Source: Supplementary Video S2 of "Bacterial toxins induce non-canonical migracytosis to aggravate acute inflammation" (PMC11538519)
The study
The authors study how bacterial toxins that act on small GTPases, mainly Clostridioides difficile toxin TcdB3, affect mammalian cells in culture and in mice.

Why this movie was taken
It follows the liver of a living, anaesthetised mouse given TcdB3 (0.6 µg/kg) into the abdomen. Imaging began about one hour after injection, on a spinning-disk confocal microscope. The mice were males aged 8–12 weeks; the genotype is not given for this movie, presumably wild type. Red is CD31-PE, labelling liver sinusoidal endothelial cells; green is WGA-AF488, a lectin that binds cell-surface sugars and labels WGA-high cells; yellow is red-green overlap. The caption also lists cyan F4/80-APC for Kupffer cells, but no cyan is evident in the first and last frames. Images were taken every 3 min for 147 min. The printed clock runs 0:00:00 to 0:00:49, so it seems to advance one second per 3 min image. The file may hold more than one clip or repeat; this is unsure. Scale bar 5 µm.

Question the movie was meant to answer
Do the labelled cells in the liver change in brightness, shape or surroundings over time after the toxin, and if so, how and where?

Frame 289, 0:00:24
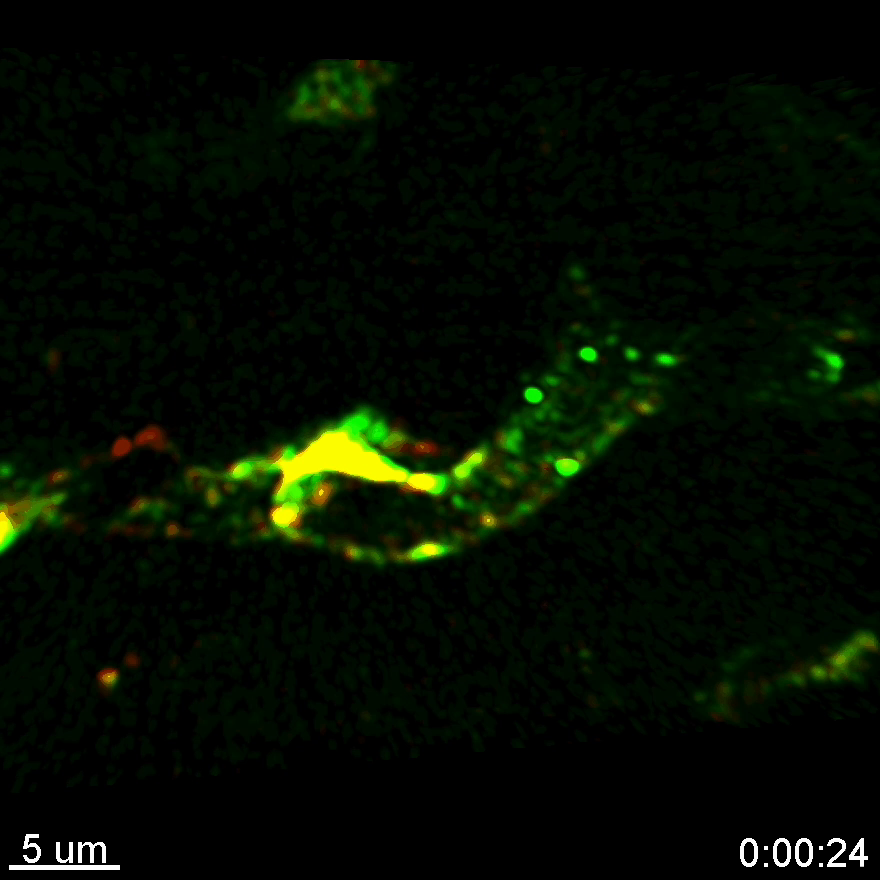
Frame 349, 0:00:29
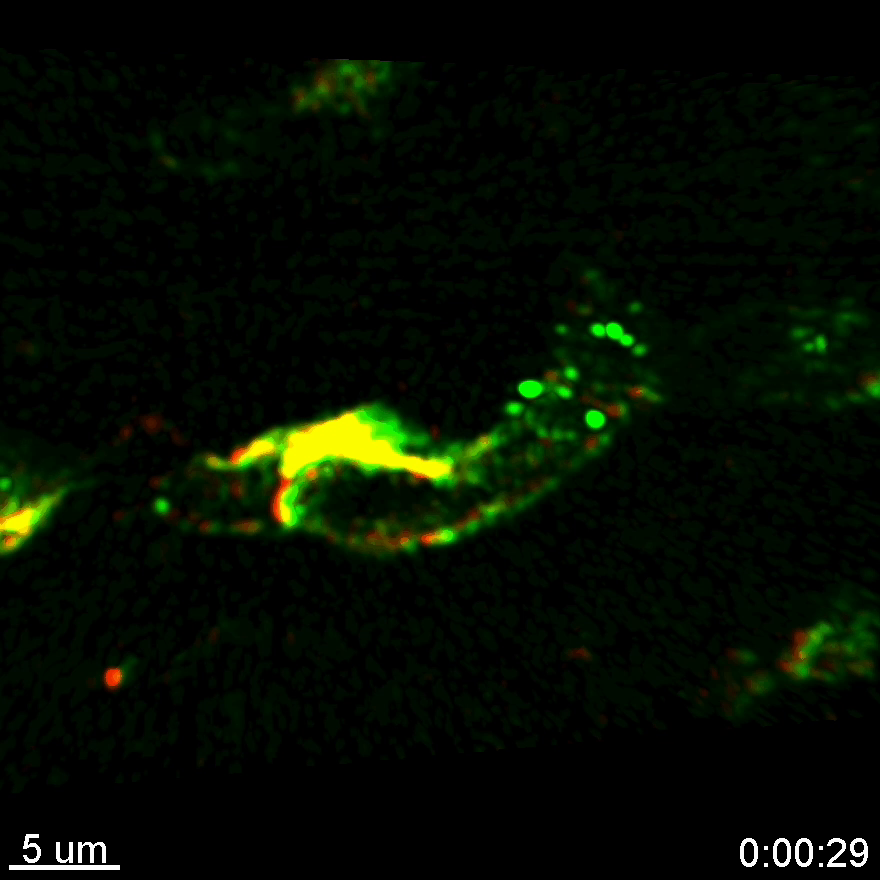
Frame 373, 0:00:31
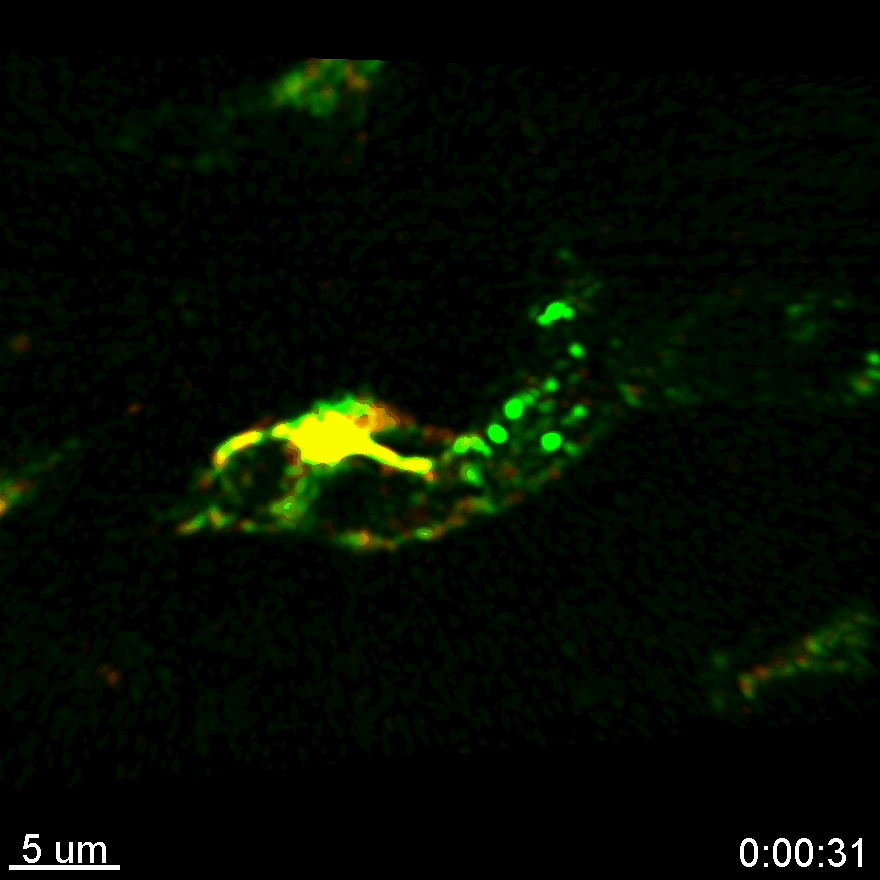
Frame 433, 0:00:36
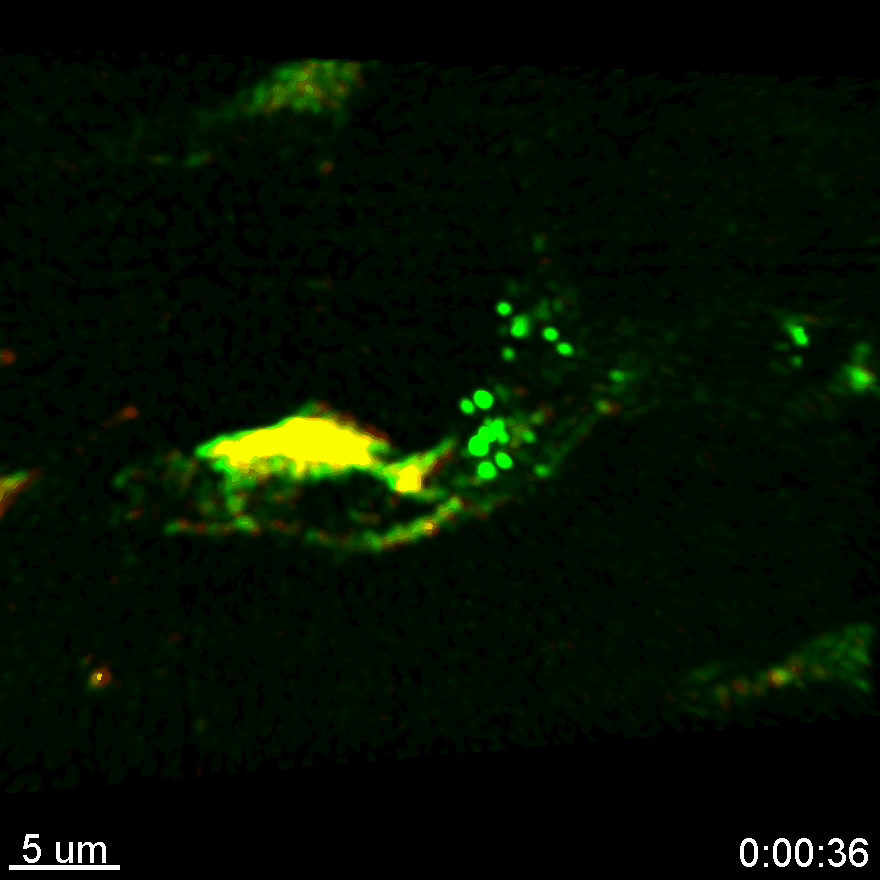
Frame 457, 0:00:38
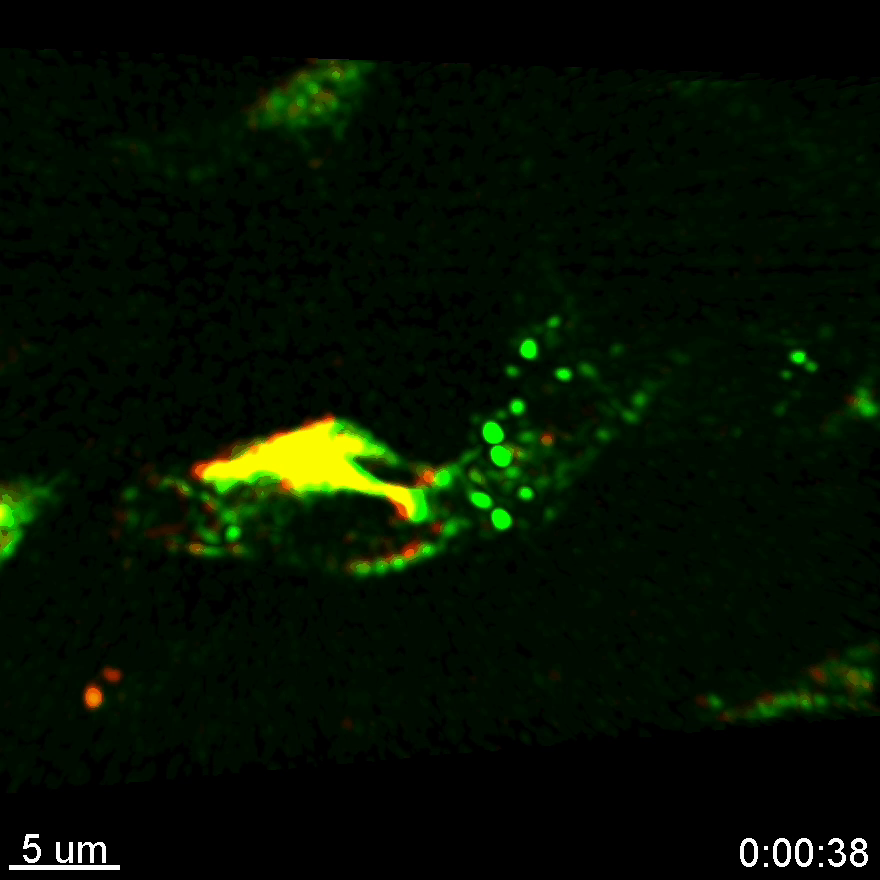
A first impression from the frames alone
WGA puncta and the dome's tail come together, opposite to a simple 'cell leaves vesicles behind' picture. Seen: around 0:00:24–0:00:29 the nearest large puncta lie roughly 4–5 µm from the tail tip. Around 0:00:36 they are about 3 µm away, and by 0:00:40–0:00:49 they abut it. The tail also gets closer to the puncta group on the far arm, so the intervening stretch appears shorter. Inference: a cell simply withdrawing toward the dome while dropping fixed vesicles should make this gap grow. The puncta may be pulled in on a fibre, carried inside a cell toward its body, or gathered by the dome cell; the tail may be advancing; or the bend may be shortening or tilting. This is a useful test of the notes' retraction model.

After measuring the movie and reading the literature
Bright lectin dots near a cell, then spread
In one vessel of one toxin-treated mouse liver, the cluster of bright lectin-stained dots nearest a shrinking vessel-lining cell shifts about 2-3 µm closer to it over roughly 45 minutes and then partly spreads back, while a farther cluster keeps its distance; the cause cannot be told from this flat movie.

The tests that would decide the cause cannot be run here: the movie has no depth, 3 min steps too coarse to follow single puncta (matching 0.51 against 0.29 for a mirrored control), and no saline partner. What follows concerns one group of bodies in one vessel.

After TcdB3 a liver endothelial cell rounds into a bright dome with a tail, and WGA-bright bodies collect at the neighbouring bend. The reader noticed tail and bodies coming together. In projection this is so: distance from tail to near group falls from about 5.0 to 2.3 µm between t24-29 and t41-45, in 15 of 15 threshold and registration variants. It holds without faulty tip detections, with a window that ignores the tip, and with constant puncta area. The tip is stationary along the axis; the puncta light shifts.

Two parts of the observation fail. The tail does not near the far-arm group, with a significant fall in 0 of 15 variants. And the approach partly reverses, to about 3.6 µm in the last images, though only four images show it. Distances rest on a scale bar that disagrees with the figure's by about 1.6, and nearest-punctum distance alone depends on size cut, one setting giving no trend.

Early on the bodies lie within a reticular WGA layer continuous with the tail, and that layer thins as they near the dome. My favoured reading, at about 40%, is that they ride on a remnant of lining that contracts or re-positions. The support is weak: with puncta masked, the layer does not refill when the bodies spread back, and the correlation drops from 0.75 to 0.36 once time is removed. Local tilt is a serious rival, since landmarks disagree by 1-2 µm and the tail swings down and returns; so is replacement of puncta.

Whether the bodies are shed migrasomes or endocytosed lectin is open: WGA was injected in blood, mock LSECs hold large WGA blobs, and mock sinusoids show WGA spots.

In Video S1, one cultured cell, rings stay fixed while the body withdraws. The simple fixed-vesicle picture fits that cell; it does not describe the near group here, in projection. The paper shows this vessel but not the closest phase, and plots no puncta position. Puncta moving along retraction fibres are known in culture. This is a modest caution, not a new mechanism.

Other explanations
1) Local tilt, focus change or tissue deformation with constant path length: 25%. For: landmarks disagree by 1-2 µm, the tail swings and returns, the approach partly reverses. Against: tail-to-far distance is steady, so uniform foreshortening of the arm is excluded; local tilt is not. 
2) Turnover (near puncta appear or brighten, distant ones fade) without movement: 20%. For: count and area rise, matching is weak and still 0.39 at a lag of 8 images. Against: the shift persists with constant area, which controls growth but not replacement; one well matched step (t32 to 33, 80%) shows puncta shifting about 21 px toward the tail vs 7 px for the tail - 1 step of 21.
3) Directed movement (reeled in on a fibre, or carried as endosomes): 15%. For: WGA is given i.v. before imaging, LSECs take up blood-borne ligands very actively, mock LSECs hold large WGA blobs (S9c) and mock liver sinusoids already show WGA spots (Fig. 5g). Against: partial return; no tracks; no fibre resolved.
4) Tail advancing along the axis: near 0; tip stationary in the measured axis coordinate.

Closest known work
Nearest: PMC9950420 (opened): in NRK cells small puncta move along retraction fibres and coalesce; some migrasomes form and shrink back. Same: mobile puncta near a cell. Differs: culture, fibres resolved, no toxin. What is left as new: a projected approach and partial return of a group of WGA bodies beside one LSEC-like cell in toxin-treated liver.
PMC11538519 (source, opened): same vessel; emergence at the rim and shrinkage, not approach.
PMC11994454 (opened): intravital mouse liver, i.v. WGA as vessel marker, neutrophil retractosomes; no toxin.
PMC8542980 (opened): review of LSEC endocytosis; supports an endosome reading in general, nothing found on WGA or toxin.
Eight searches (titles and abstracts) found no report of toxin-induced vesicles approaching an LSEC in vivo.

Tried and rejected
Claim withdrawn after re-check: that the lining 'refills in step' with the puncta; with puncta masked it does not. Reversal size lowered from 4.2 to 3.6 µm after removing a tip jump. Loose yellow-mask tail tip jumped 50-60 px, replaced by axis position, 4 of 26 images still jump. Constellation matching too weak for tracks. Single drift correction rejected because landmarks disagree; five registrations run. Nearest-punctum distance alone rejected: depends on size cut and count; at a strict mask and small size cut its trend is flat (rho -0.10, p 0.62). First script failed on import.

